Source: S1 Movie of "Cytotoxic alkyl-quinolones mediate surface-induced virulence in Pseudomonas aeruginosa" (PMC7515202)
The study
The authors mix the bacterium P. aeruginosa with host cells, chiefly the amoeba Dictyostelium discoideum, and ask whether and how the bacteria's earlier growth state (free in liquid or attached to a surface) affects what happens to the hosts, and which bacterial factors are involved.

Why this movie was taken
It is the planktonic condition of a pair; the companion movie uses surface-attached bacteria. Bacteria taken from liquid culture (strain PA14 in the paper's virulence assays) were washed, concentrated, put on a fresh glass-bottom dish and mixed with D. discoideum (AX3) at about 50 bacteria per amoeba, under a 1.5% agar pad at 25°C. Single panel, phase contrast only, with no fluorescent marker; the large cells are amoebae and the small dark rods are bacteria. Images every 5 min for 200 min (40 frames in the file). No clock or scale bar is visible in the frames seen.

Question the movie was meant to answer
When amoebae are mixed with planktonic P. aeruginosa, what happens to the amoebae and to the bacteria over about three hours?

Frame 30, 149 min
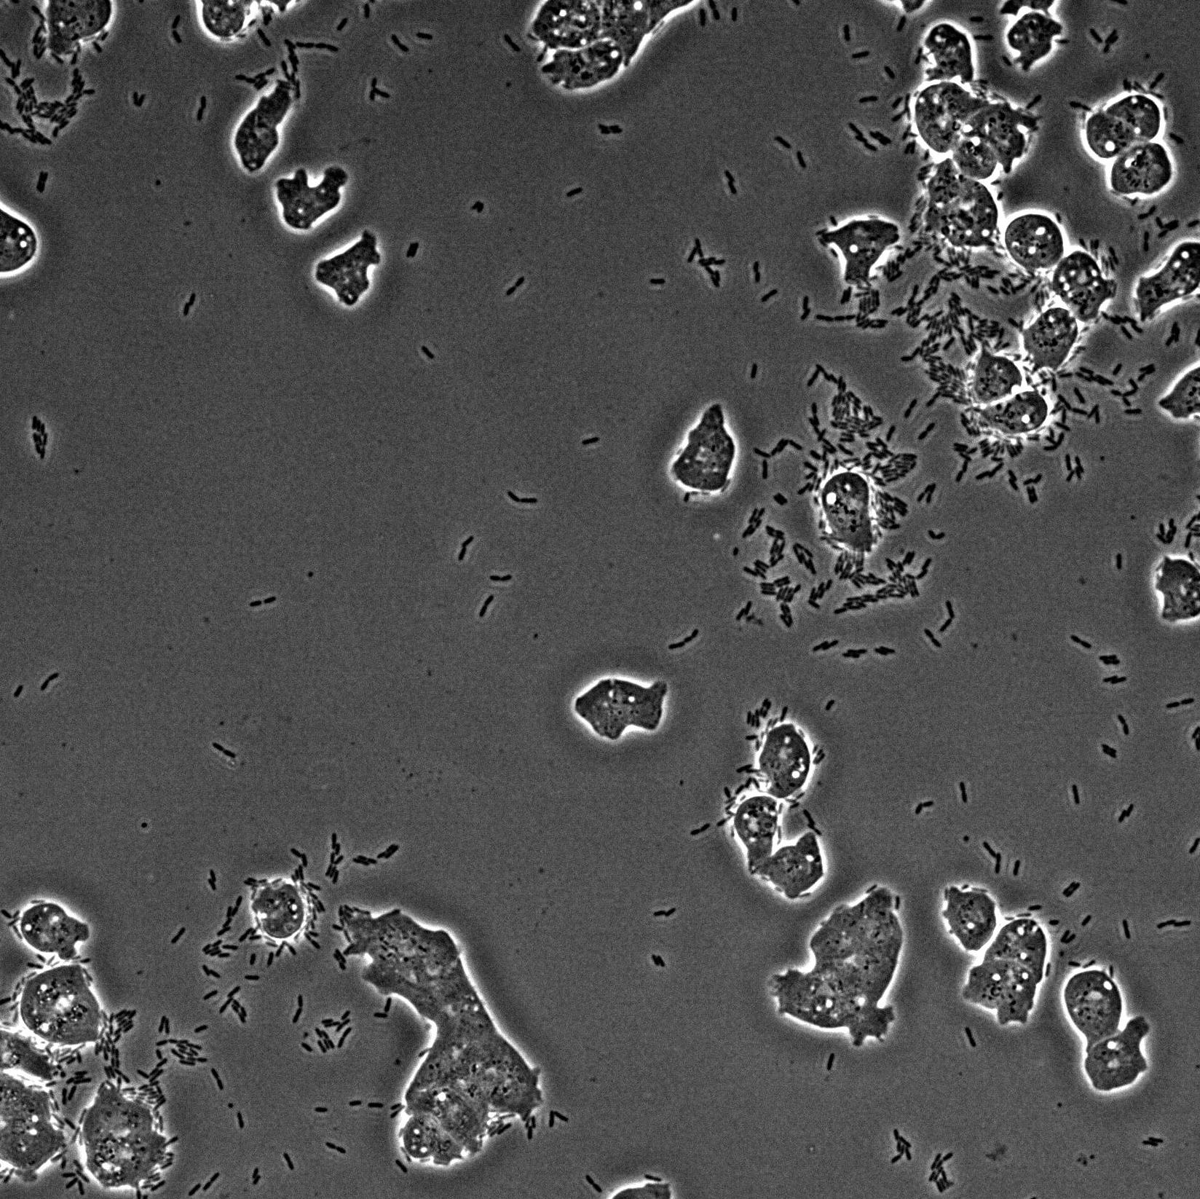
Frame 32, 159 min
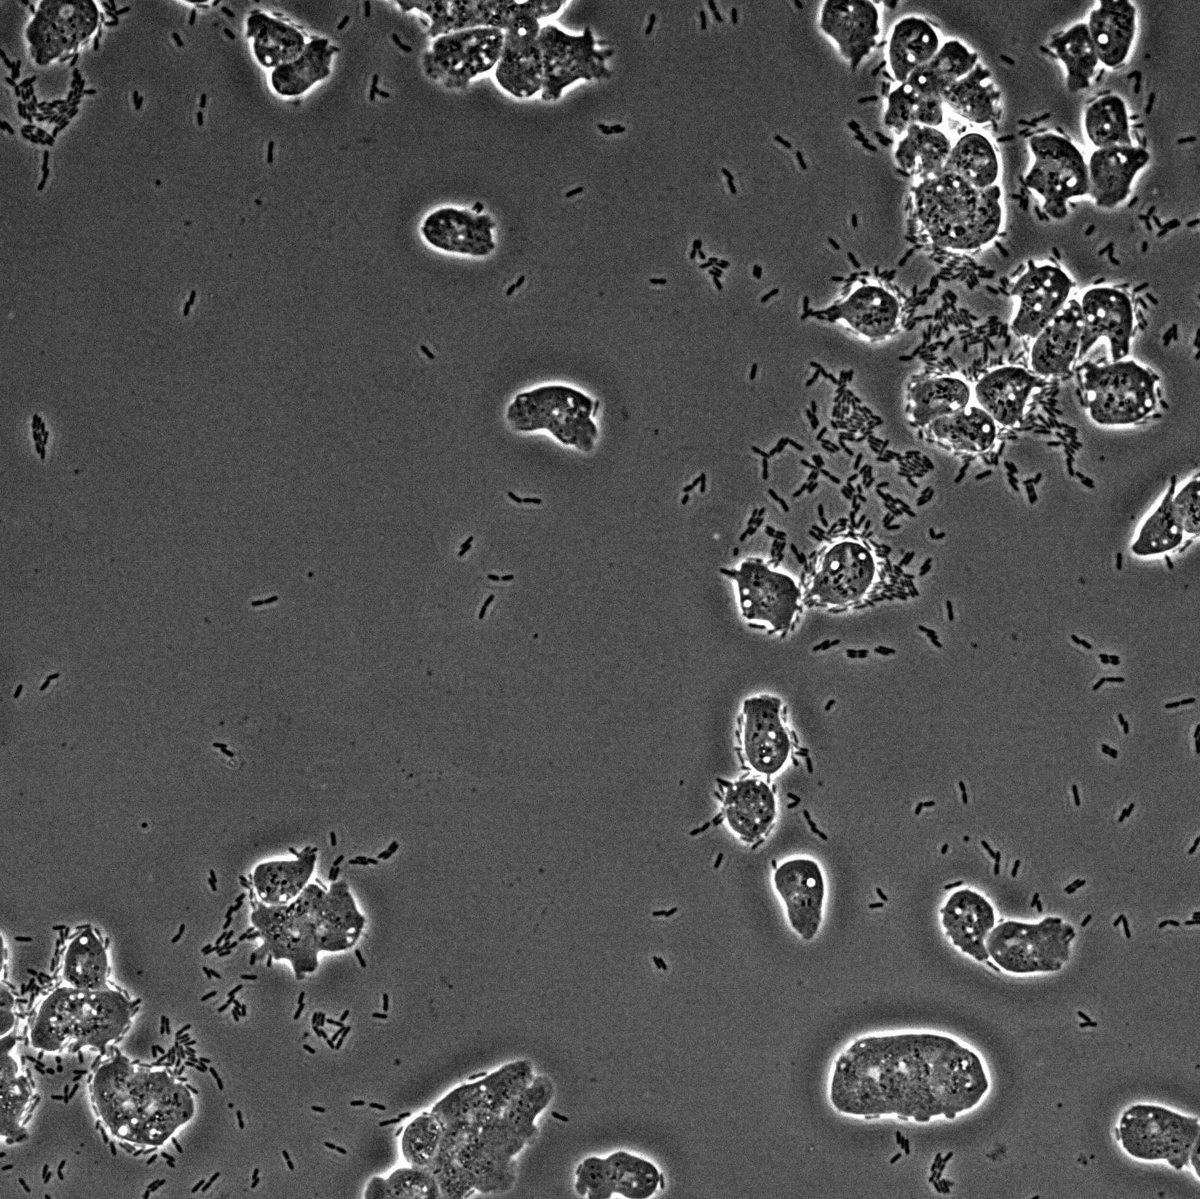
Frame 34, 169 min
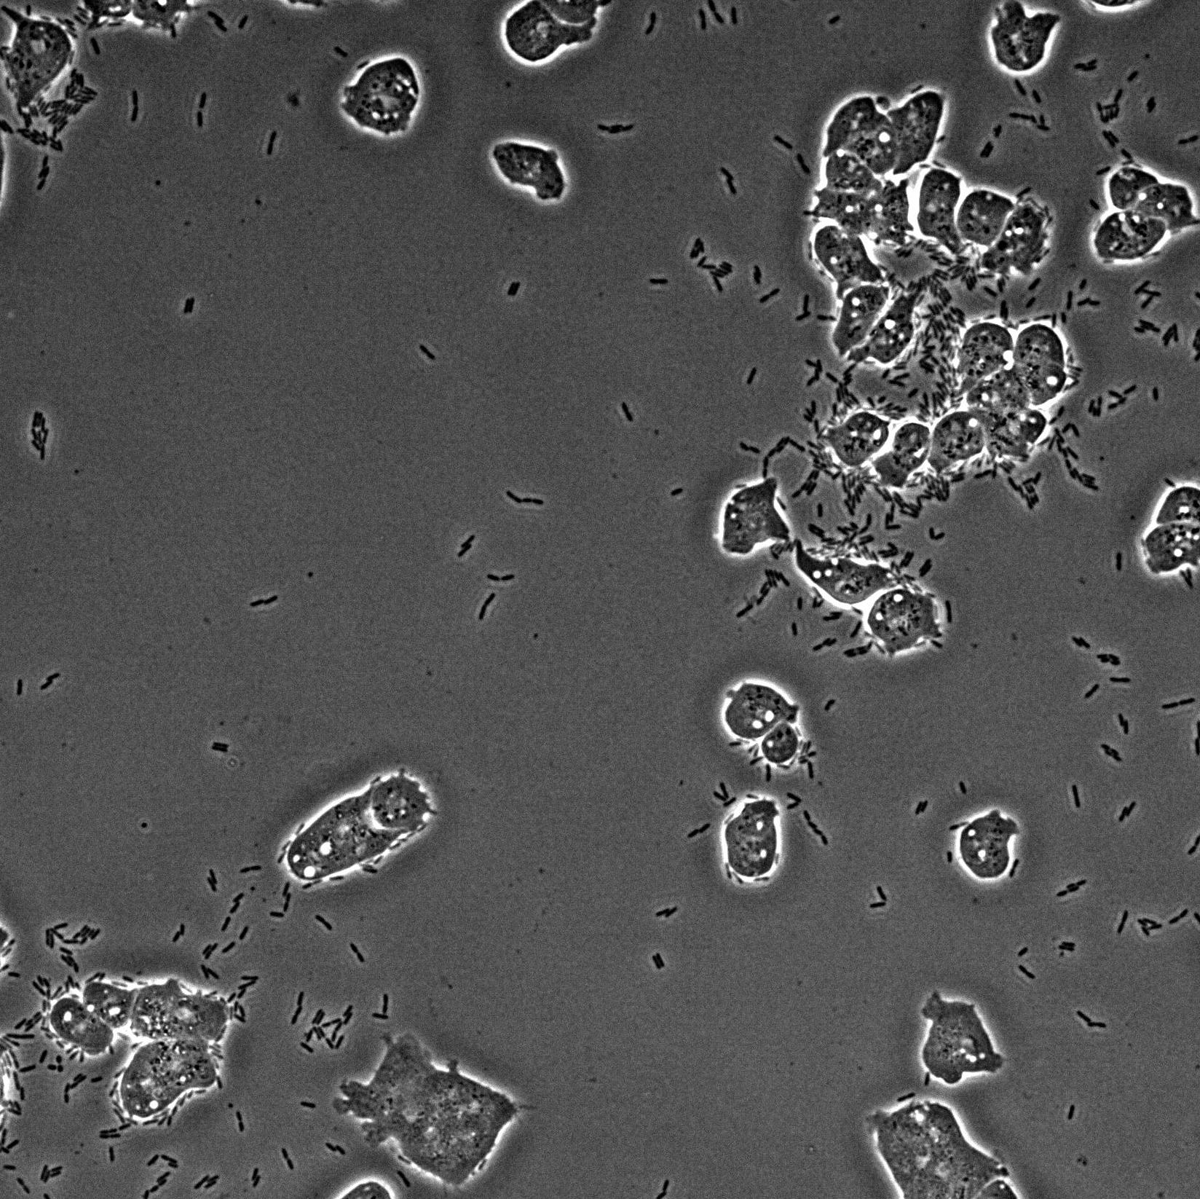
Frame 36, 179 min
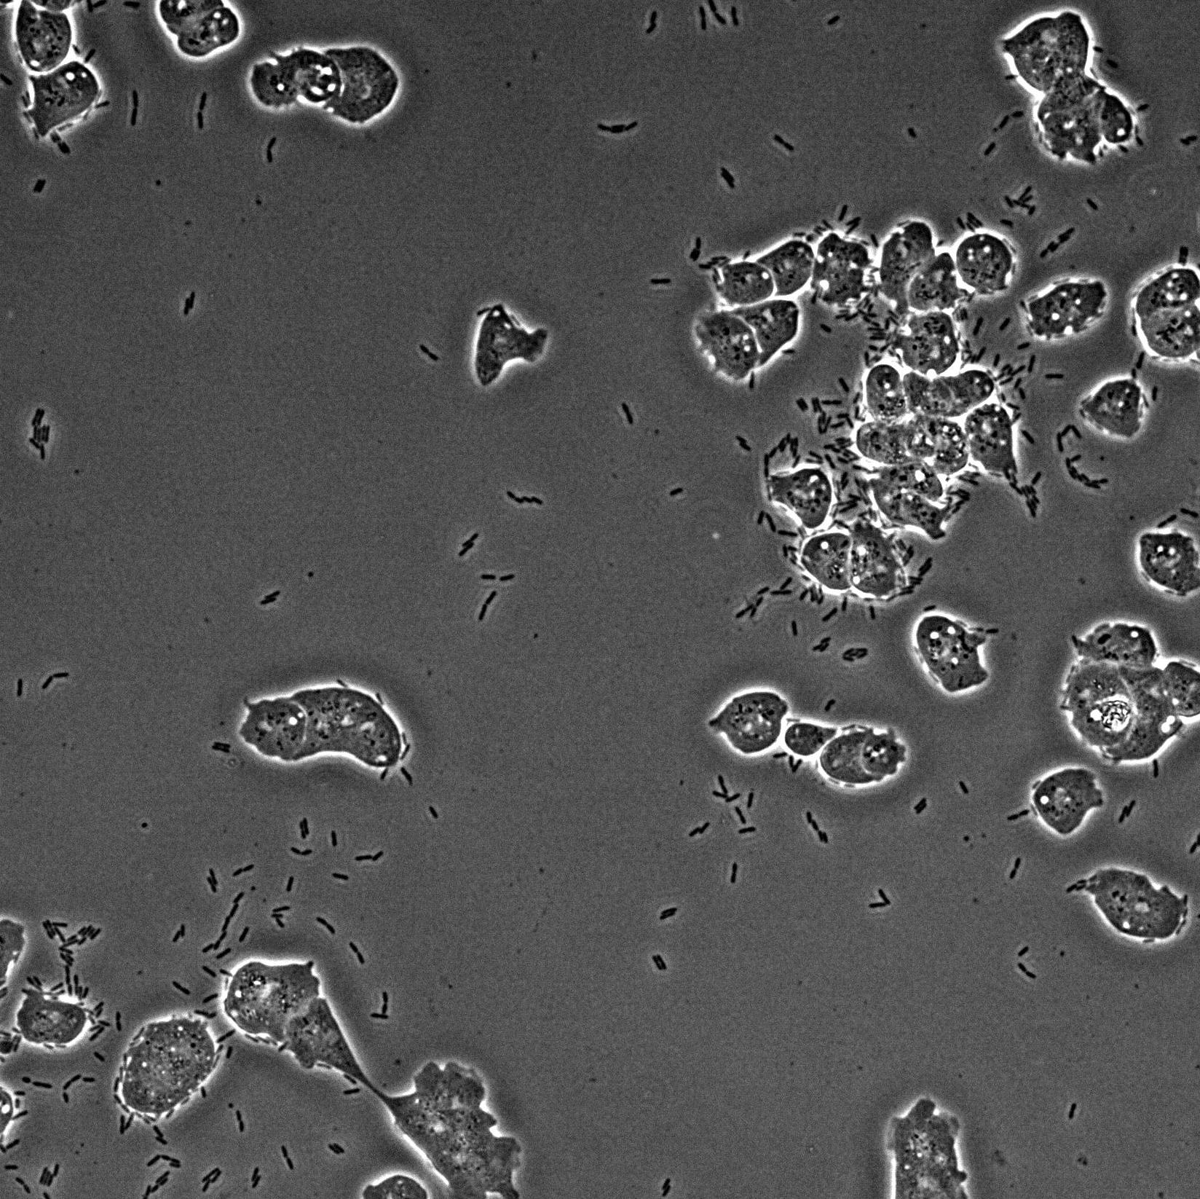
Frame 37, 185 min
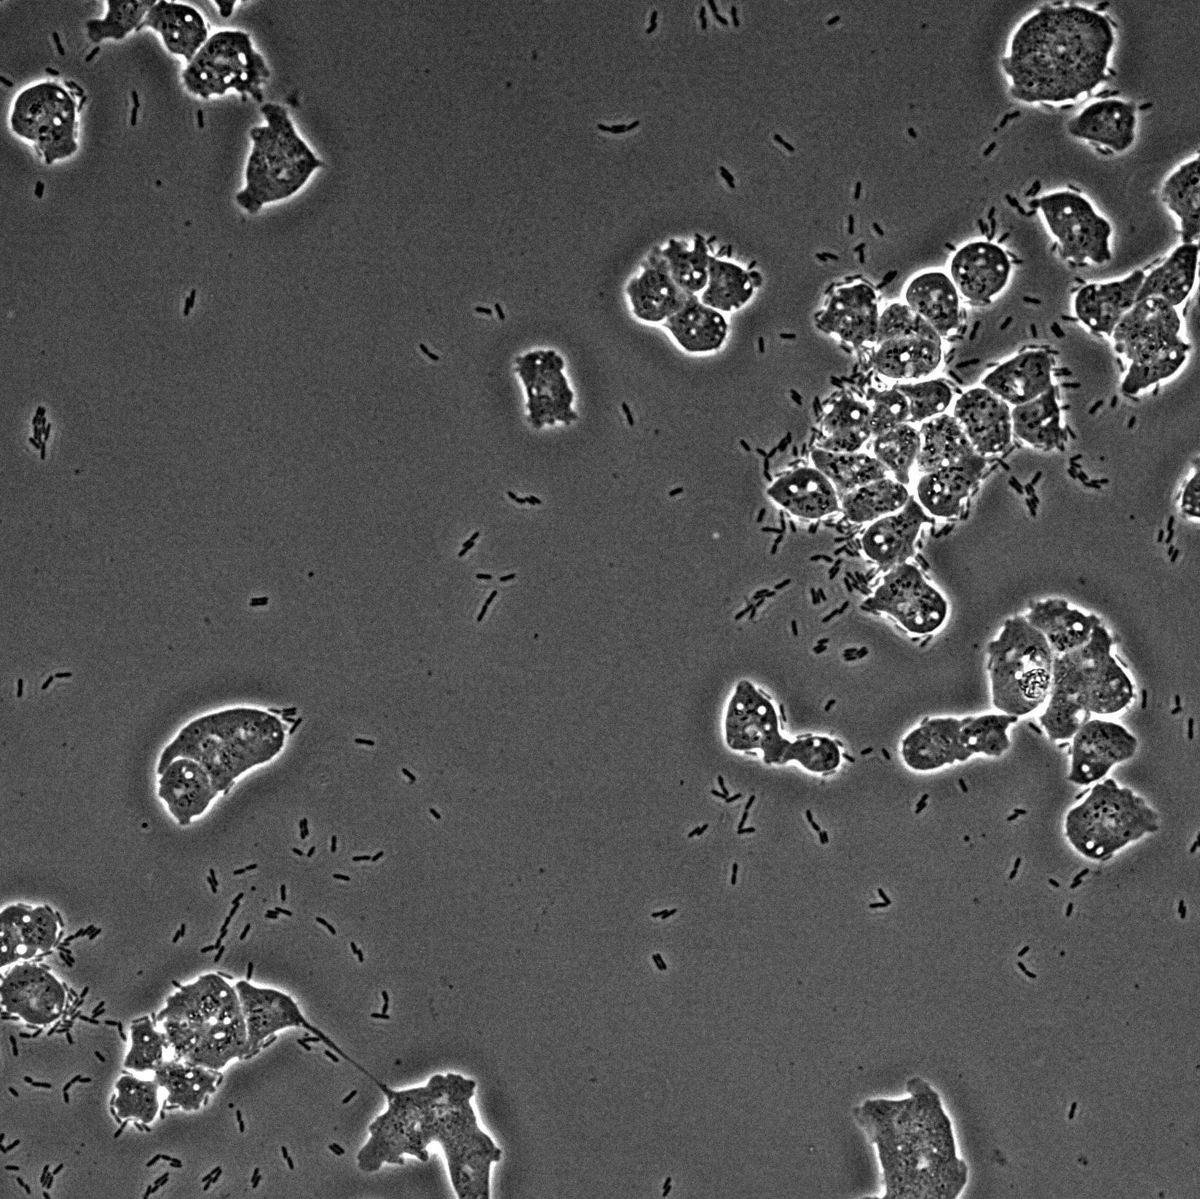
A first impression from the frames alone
Late amoebae sit among rods without clearing them. Frames show early amoebae leaving nearly bare footprints (21-31 min). From about 138 min an amoeba inside the lower lawn patch stays there about 20 min ringed by packed rods, and its footprint at 159 min still holds rods. Another small amoeba stays at a small patch beside the lower-right group for roughly 92-138 min while many rods remain. These cells still move and ruffle. Inference: uptake may saturate, dense interlocked rods may resist capture, or bacteria aged on the surface may become harder to ingest before any killing starts.

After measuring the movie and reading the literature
Some amoebae linger among bacteria without finishing them
A few amoebae do sit among bacteria and leave many behind, but this happens from the first half hour as well as late, and in this one movie late amoebae still clear about three quarters of the bacteria they cover.

What cannot be tested comes first: this is one phase-contrast movie, so the proposed causes (satiated amoebae, interlocked rods, rods ageing on glass) change together, and rods eaten cannot be told from rods pushed aside or hidden. No cause is shown here.

What is seen: three amoebae followed by eye linger among rods. Two are those the first reader named. The late one, from about 133 min, is ringed by rods and leaves rods behind, but it creeps through the patch rather than staying still. Rod signal there falls 16% between 128 and 149 min and 37% by 159 min, and most is gone by 174 min after others arrive. The small lower-right cell clears its patch partly. The third is early: from about 15 to 55 min an amoeba at lower left sits among rods with no net rod loss, then separates into two. So lingering does not require late amoebae or old rods.

The reader asked for clearance per area visited. Amoebae were segmented in every frame. Grouping visited tiles into events, those keeping more than half their rods were 5 of 48, 3 of 27, 5 of 41, 5 of 43 and 4 of 37 across five epochs, 22 of 196 in all, with no late rise. Proportional rod loss per amoeba area was highest in the last hour.

Some measurements go the other way. Tile by tile, clearance fell from 87% in the first half hour to 74-77% later, and from 94% to 75% where amoebae stayed at least four frames, though the last figure rests on 27 tiles. The decline survives adjustment for dwell, density, earlier visits and clumping. Its slope is near zero after about 70 min, with a wide interval. Absolute rod loss per amoeba area fell threefold as rods grew scarce. So clearance is not strictly constant, but no drop begins at the time claimed. Denser tiles were cleared more, which argues against packing.

In the companion movie of surface-attached bacteria the rod measure stays flat while amoebae lyse.

The best explanation, inferred, is variation between amoebae in imperfect uptake, with crowding and perhaps division pauses. The paper describes complete clearance and its S1 and S3 Figs agree with live, feeding amoebae. Amoebae touching P. aeruginosa and leaving it uneaten are already published, with PA14 among the poorly ingested strains. What remains is the small early fall, cause unknown.

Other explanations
1) Uptake saturation after feeding (about 15%). For: tile clearance falls over the first 70-100 min; absolute loss per amoeba area falls threefold. Against: proportional loss per area rises late; previously visited tiles are cleared slightly better after adjustment (+0.11 [0.04,0.17]), although that tests places, not fed cells.
2) Dense interlocked rods resist capture (about 10%). For: clump size rises (ln 4.94 to 5.56 by f22-28). Against: denser tiles are cleared more; clump coefficient -0.022 [-0.059,+0.012], which does not exclude a small effect.
3) Rods harder to ingest as they age on glass (about 10%). For: early decline. Against: no further trend after f15; late rods are still lost. Rod age, feeding and time are inseparable here.
4) Division-related pause (a possible contributor in 1 of 3 followed cells). For: cell C splits at f12-15. Against: no split noted for A or B; no nuclear marker; two lobes on a thread may be cytofission rather than mitosis.
5) Displacement and hiding (contributor). Rods appear dragged and compacted near clusters at f30-36, so removal is an upper bound on eating, most of all late.
6) Early AQ poisoning (under 5%): late cells keep moving and do not lyse, unlike S2. AQs were not measured.

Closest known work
PMC13695109 (opened), nearest: D. discoideum sometimes ingests P. aeruginosa on contact, and in other instances releases it after minutes and moves away; PAO1, PAK and PA14 are poorly ingested because of OSA-type LPS. Same: amoebae leave touched wild-type rods uneaten. Differs: fluorescent single bacteria, DH1-10 amoebae, no lawn time course. Left as new: only the small early fall in tile-level clearance, cause unknown.
PMC10056890 (opened): starvation lowers phagocytosis, about 50% by 6 h; here cells are feeding, about 3 h.
PMC7416115 (opened): elongated targets are harder to engulf, chiefly in RGBARG mutants; not time or rod age.
PMC8545105 (not opened, search abstract only): ingestion and killing of bacteria including P. aeruginosa.

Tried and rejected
Two rim-threshold masks missed large or flat cells; a first classifier run gave no output, replaced by a coarser one, checked by eye on eight frames with small misses on flat cell edges. Amoeba-size split failed: nearly all visits fell in one class because touching cells merge. Unvisited tiles change by a few percent per frame at most epochs, reaching 4-10% loss in dense tiles at f29-40, and gain up to 5.6% in sparse ones, so late tile values are less secure. Adjacent frames all differ. The fixed darkness threshold may undercount late or halo-adjacent rods. Event counts depend on the grouping rule; late long-cover events are few (8).

